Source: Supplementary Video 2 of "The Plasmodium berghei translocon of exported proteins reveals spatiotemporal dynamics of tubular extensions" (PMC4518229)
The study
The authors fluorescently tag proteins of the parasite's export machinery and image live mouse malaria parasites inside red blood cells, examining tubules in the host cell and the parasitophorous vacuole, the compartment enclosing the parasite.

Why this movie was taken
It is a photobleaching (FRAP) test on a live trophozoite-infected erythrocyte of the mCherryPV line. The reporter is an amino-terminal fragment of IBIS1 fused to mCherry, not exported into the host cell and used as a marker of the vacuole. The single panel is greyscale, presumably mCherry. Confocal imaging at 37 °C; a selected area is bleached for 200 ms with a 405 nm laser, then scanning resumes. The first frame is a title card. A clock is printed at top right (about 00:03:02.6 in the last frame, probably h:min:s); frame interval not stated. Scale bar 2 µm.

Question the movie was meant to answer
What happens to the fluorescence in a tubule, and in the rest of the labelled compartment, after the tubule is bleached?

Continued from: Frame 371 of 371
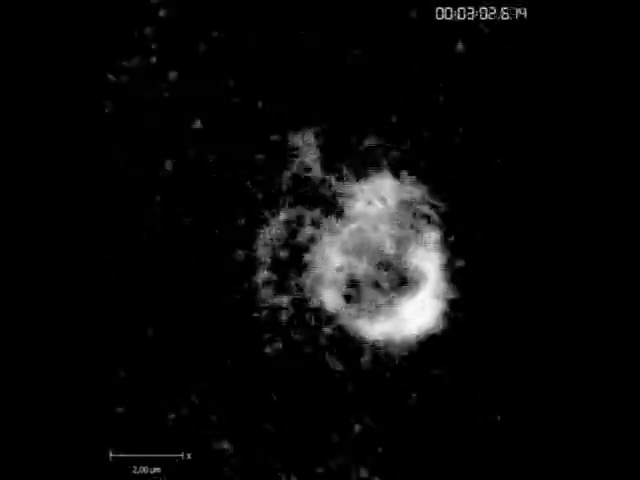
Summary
The trophozoite secretes mCherryPV into its parasitophorous vacuole, where the reporter outlines the parasite and also fills a fainter tubule looping about 2 µm into the red cell. Host cytosol inside the loop stays dark, consistent with a reporter that is not exported. From 0 to 59 s the loop persists with flicker, while the parasite tilts or deforms and shifts the vacuole's bright regions. A joint dip at 28.7 s reversed in one scan and was probably a focus or encoding fault. The target disc appeared at about 39 s, before any lasting loss. The 405 nm pulse probably fell in the clock's 12 s gap after 58.8 s: when scanning resumed at 71 s the loop was nearly dark, the vacuole's tubule-facing rim had fallen to about a third, and the vacuole as a whole was about a fifth dimmer. The rim and the tubule's upper limb then recovered partly over about 10 s. The bleached loop stayed near a sixth of its usual signal until 115 s, reappeared within a few seconds at about half, and held that to 182.6 s.

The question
This movie answers the question partly. The tubule lost most of its mCherryPV (frames 214 to 216) and showed almost no return for at least 43 s (frames 216 to 277). Its signal then stepped up to about half (frames 277 to 283) and stayed there. The vacuole's near rim and upper end brightened in the same scans, so the step is probably the tubule and parasite returning to focus, not the refilling itself. Reporter in the bleached loop still favours entry of unbleached protein over a sealed tubule, but its speed cannot be read. In the rest of the compartment, the outer crescent was undiminished, while the near rim and upper limb lost signal and partly regained it from 74 to 81 s as the upper end and, slightly, the outer flank faded. That fits redistribution within a connected lumen, though stray light and tilt are not excluded. The vacuole ended about a sixth below its earlier level. A focus control and three-dimensional intensity traces are missing.

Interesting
First, the upper limb and near rim recovered within about 10 s, yet the neighbouring bleached loop stayed dark for tens of seconds. A constriction, partly bound reporter or a loop out of focus could cause this. In P. falciparum, bleached tubules recovered in some cells and not in others, and electron microscopy showed a possible constriction where tubules leave the vacuole [PMC5007283]. Confidence is low to moderate; fast volumetric FRAP comparing bleaches within the vacuole and tubule would separate these.

Second, the tubule system changed layout. The broad arch at 26 s had become a lower, more compact loop by 130–142 s, with a separate spur clear from about 155 s. The vacuolar membrane may be remodelling, or the parasite may have tilted. I am moderately sure of the changed appearance, but not of its cause; three-dimensional imaging with a vacuolar membrane marker and an unbleached control would help.

Third, mCherryPV repeatedly concentrated along the lower outer flank, including at 26, 130 and 183 s. This could be a wider vacuolar pocket or a distinct subdomain. I am confident of the unevenness, not its meaning; co-imaging a membrane marker and a second soluble vacuolar reporter, or electron microscopy, could distinguish them.

